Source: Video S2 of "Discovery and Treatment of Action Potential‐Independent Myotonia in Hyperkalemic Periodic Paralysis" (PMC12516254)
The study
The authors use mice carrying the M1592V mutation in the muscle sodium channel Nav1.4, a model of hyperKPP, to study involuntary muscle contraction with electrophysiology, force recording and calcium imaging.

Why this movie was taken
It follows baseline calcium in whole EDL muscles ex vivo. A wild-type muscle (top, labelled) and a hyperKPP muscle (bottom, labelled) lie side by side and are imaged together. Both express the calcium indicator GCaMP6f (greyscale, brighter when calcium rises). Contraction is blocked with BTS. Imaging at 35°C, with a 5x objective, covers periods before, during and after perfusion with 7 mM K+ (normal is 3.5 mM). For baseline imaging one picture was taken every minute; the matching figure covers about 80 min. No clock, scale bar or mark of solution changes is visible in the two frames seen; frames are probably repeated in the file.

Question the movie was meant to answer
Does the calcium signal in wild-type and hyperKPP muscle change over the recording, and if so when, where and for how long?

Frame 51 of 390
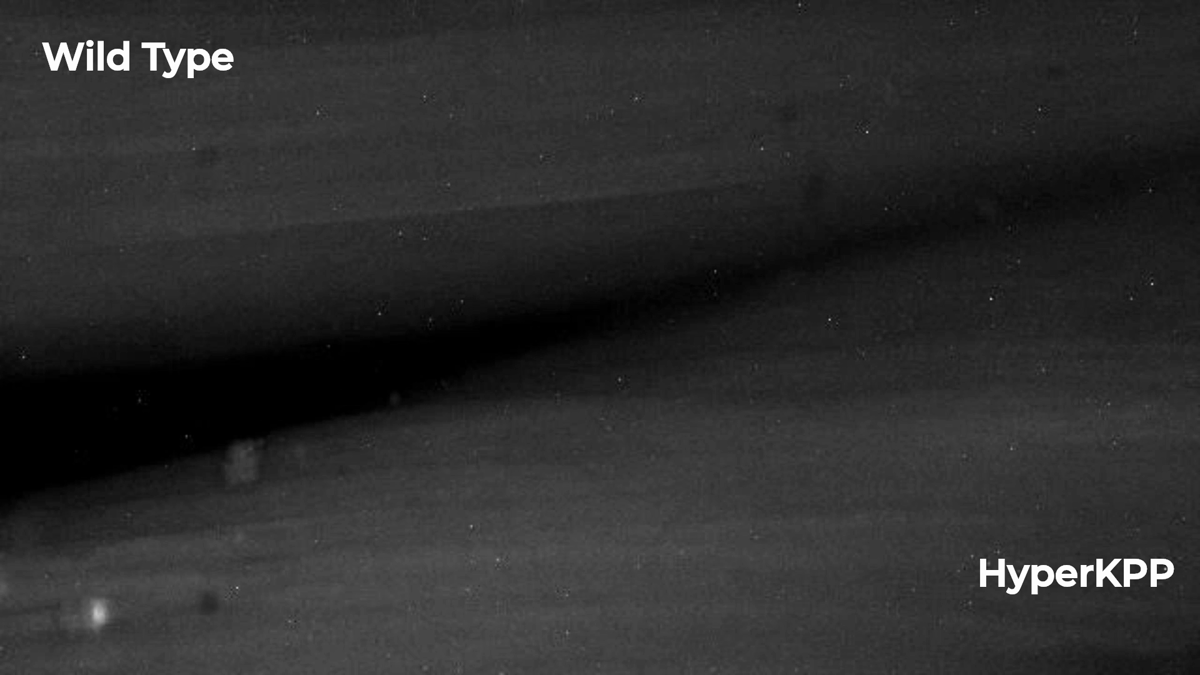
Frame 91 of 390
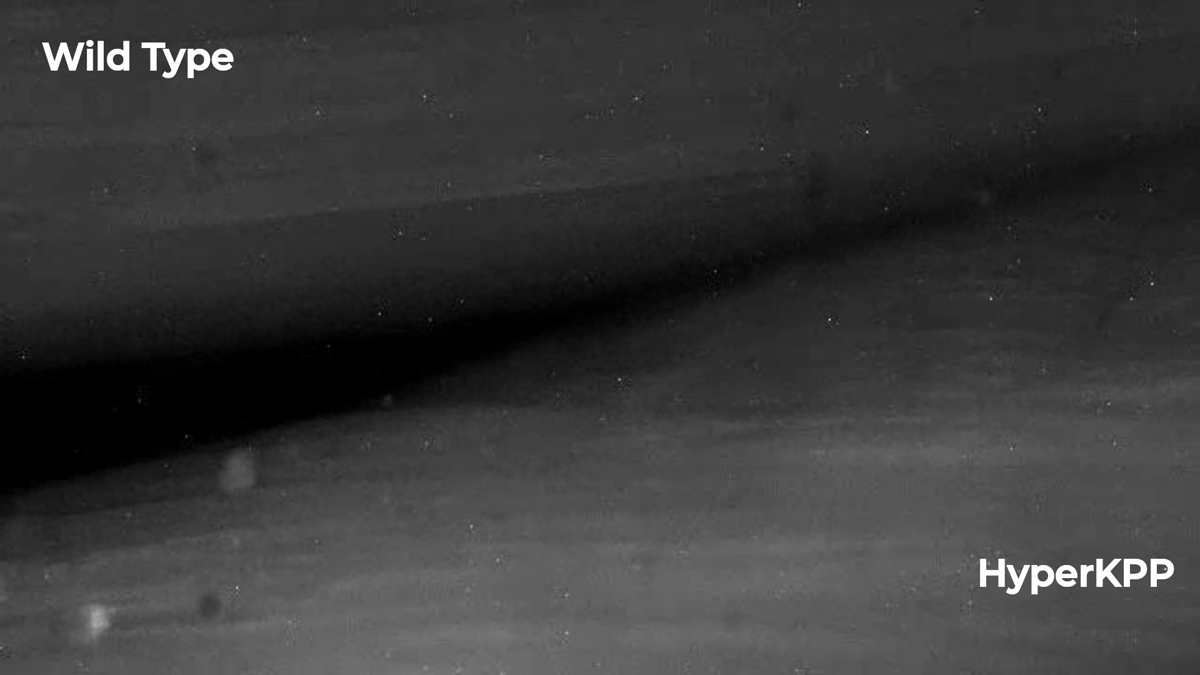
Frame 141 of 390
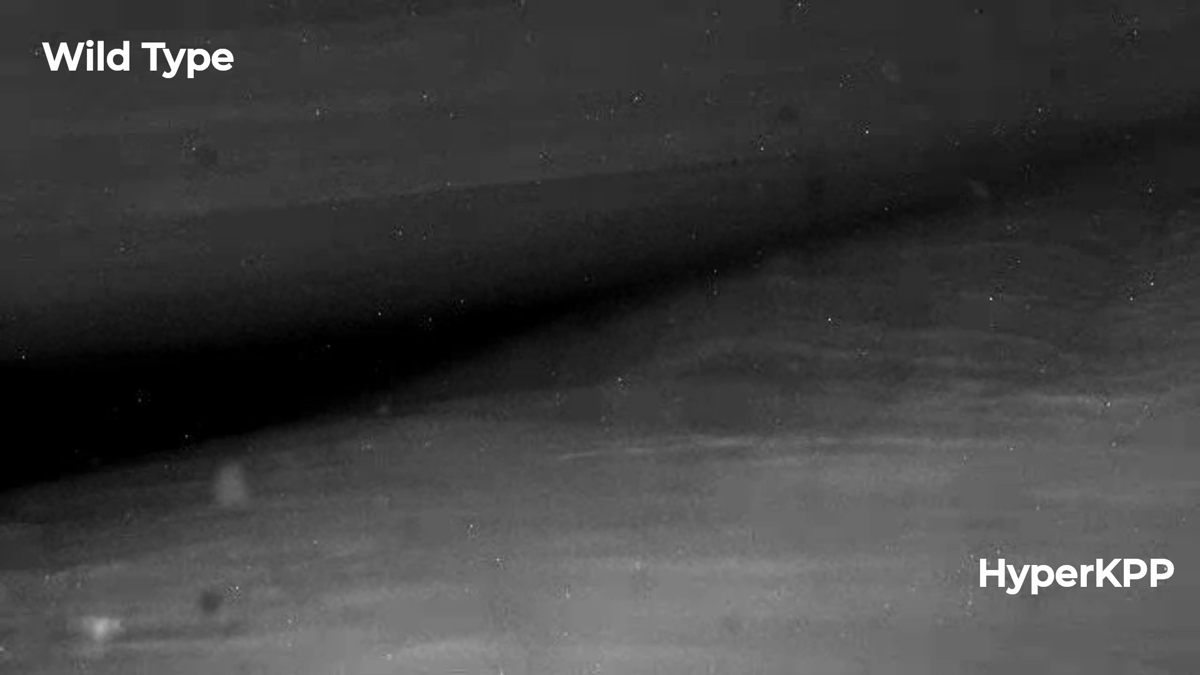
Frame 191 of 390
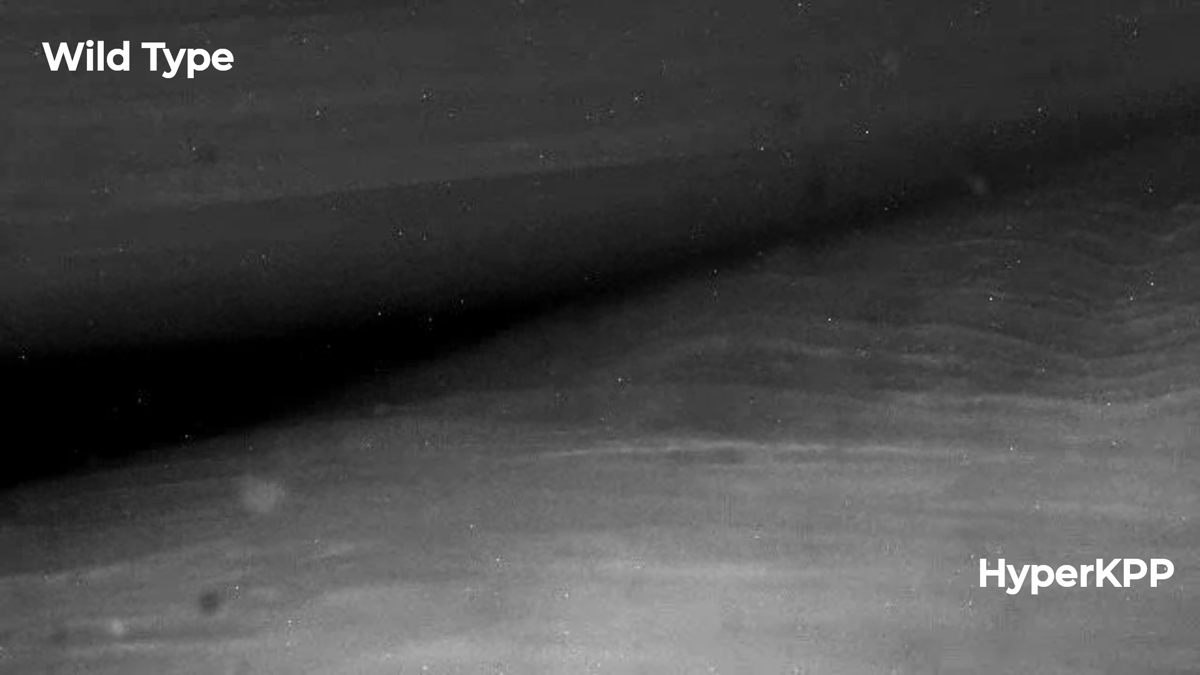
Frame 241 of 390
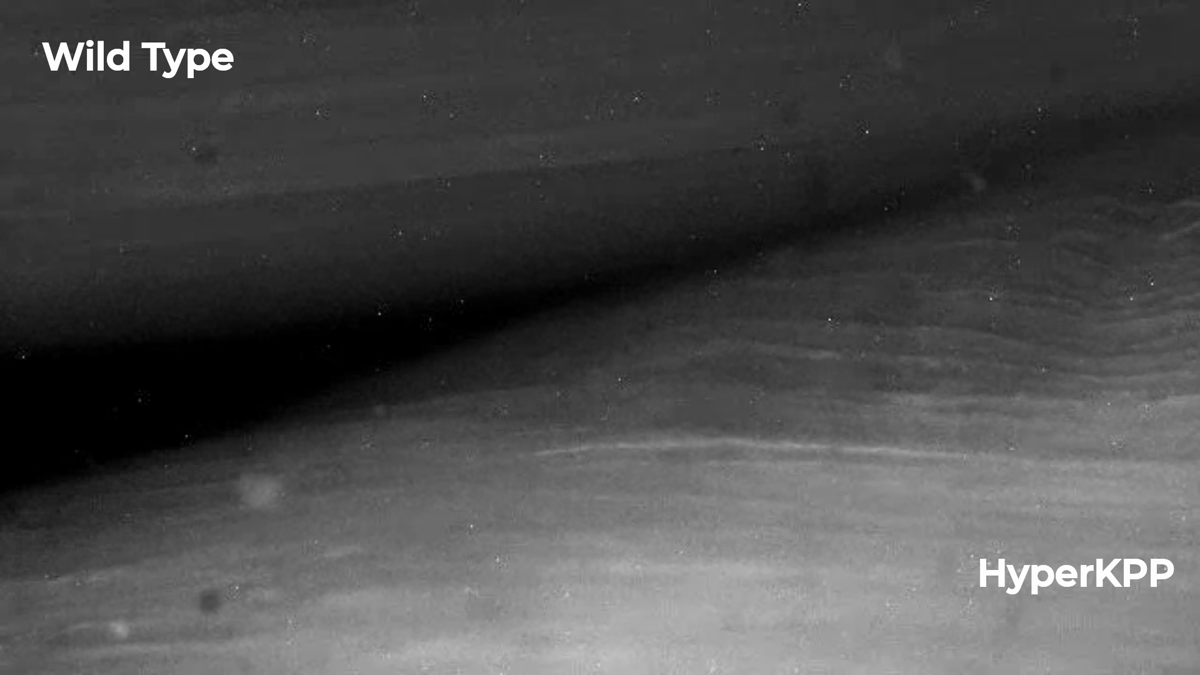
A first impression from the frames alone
Smooth, muscle-wide calcium rise in the mutant with no flashing fibres, pointing to release without ordinary firing. Seen: GCaMP6f climbs smoothly in many fibres together from about frames 51-56, reaches about three times its starting brightness in the brightest bands by about frames 241-266, and no new on-off fibre stripe appears. Wild-type fibres under the same light and bath gain only about a fifth. Known: adult fibres are not electrically coupled, so independent myotonic runs should light different fibres in successive pictures. Inference: steady partial depolarization by leaky Nav1.4 may hold Cav1.1/RyR1 release above SERCA uptake, so calcium could rise and drive contraction without action potentials. At about one picture a minute, brief or very fast firing cannot be excluded.

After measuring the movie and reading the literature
Slow muscle-wide calcium rise in hyperKPP, already published
In one diseased mouse muscle bathed in extra potassium, calcium rises slowly in every strip measured without flashing fibres, which is what the source paper already reports, plots and tests with voltage recordings.

What the movie alone cannot show comes first: whether fibres fired, where the calcium came from, and why. Those tests need electrodes and drugs. The source paper did most of them; I could not.

What is seen, in one pair of muscles, holds up. All 168 of 168 strips of the hyperKPP muscle brighten, by a median of 2.4 times; the 76 wild-type strips have a median of 1.1. After the first twelve pictures none of the 168 shows a single-picture flash above 5%, whereas the same test finds 37 when a fibre visibly flashes at frame 31 and 6 two pictures later. Sparse sampling would probably not hide ordinary myotonic runs: thinned to seven pictures, the paper's flashing movie still shows transients in 77 or 84 of 96 mutant strips and in none of 45 wild-type strips.

Several measurements go against the first reader's wording. The rise is already under way in normal potassium and only accelerates near frame 51. Brightness steps shared with the wild type sharpen the onset. The threefold size shrinks to about 1.8 once a plausible display offset is restored, matching the authors' plot. Half the strips (85 of 168) dim slightly late on. A local bright zone of unknown nature, debris or damage, creeps along the muscle at frames 296-341. Slow changes over many pictures are less well excluded. In the flashing movie, strip peaks bunch together, so the premise that firing fibres light independently is weaker than assumed.

The central inference, release without action potentials, is the paper's own headline. It describes this movie, plots what appears to be this pair in Figure 3E, averages four muscles per group, and reports no action potentials in 18 fibres from 3 mice. Dantrolene suppresses prolonged force, removing external calcium does not, and sodium channel blockers reduce the calcium rise.

The specific cause proposed, steady depolarization holding Cav1.1 and RyR1 open, is not supported as a sole cause. Wild-type muscle brought to a similar potential with 9 mM potassium neither contracts nor gains significant calcium. The authors instead infer sodium overload and RyR1 leak through an unknown link.

Earlier work on this mouse saw unstimulated contractures but blamed action potentials; plateau potentials in myotonia congenita are much more depolarized. All figures and the supplement were opened. Nothing of substance is left as new: this is a correct rediscovery of the paper's main finding.

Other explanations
1. Unsynchronised or fast firing hidden by slow sampling, about 5%. Tested: thinning the real firing movie S1 to only 7 pictures still leaves 84 of 96 or 77 of 96 hyperKPP strips with transients above 5% (two offsets) and 0 of 45 wild-type strips; S1's time base is not known, so the match to one a minute is approximate. Also against: 18 silent fibres. For: in S1 strip peaks cluster (10th-90th percentile at frames 824-965 of 1463), so firing fibres flare together more than the reader's independence premise assumes; steady fused firing would be smooth.
2. Depolarization alone through Cav1.1, about 8%. For: 3.3 mV extra depolarization in 7 mM K+. Against: 9 mM K+ wild-type control and early start.
3. Optics, focus, movement or display as main cause, under 5%. For: shared steps, edge movement, black clipping, wild-type strips 0.68-1.26x. Against: wild-type median only 1.10x under the same light; drugs lower the signal. These do distort size and local pattern.
4. Hypoxic or dying fibres, about 5%. For: signal stays up after normal K+ returns; the moving bright zone at frames 296-341 could be local damage. Against: authors report potentials near -65 mV, excitability, recovery of potential (data not shown) and drug protection.

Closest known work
Nearest: PMC12516254 (source, opened): same movie, observation and central conclusion; differs from the reader by proposing Na+ overload plus RyR1 leak and rejecting depolarization as sole trigger. Left as new: nothing of substance.
PMC4760441 (Khogali 2015, passages opened): same M1592V mouse, unstimulated force and sudden contractures, attributed to spontaneous action potentials; no such imaging in the passages read.
PMC8079152 (Myers 2021, passages opened): myotonia congenita plateau potentials, -25 to -35 mV (abstract), non-firing, with NaPIC and Cav1.1; a far larger, shorter depolarization. The source paper cites calcium elevation during plateaus.
PMC8550231, PMC7547078 (not opened, abstracts only): RyR1 leak and heat contracture from RyR1 mutations.

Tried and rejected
Phase correlation failed in the hyperKPP region and was unreliable in wild type. The gap clips to 0 and gives no usable background. The corner ratio of about 8x was rejected as movement plus clipping. The 40 grey-level offset is inferred from the match to Fig 3E, not stated by the authors; 35 and 45 fit nearly as well. My first reading of the frame 296-341 spot as plain debris is withdrawn: nature undecided. A quartic-fit test left residuals of up to +13% and -8%; I did not locate them, so changes lasting many pictures are less tightly excluded than single-picture flashes.

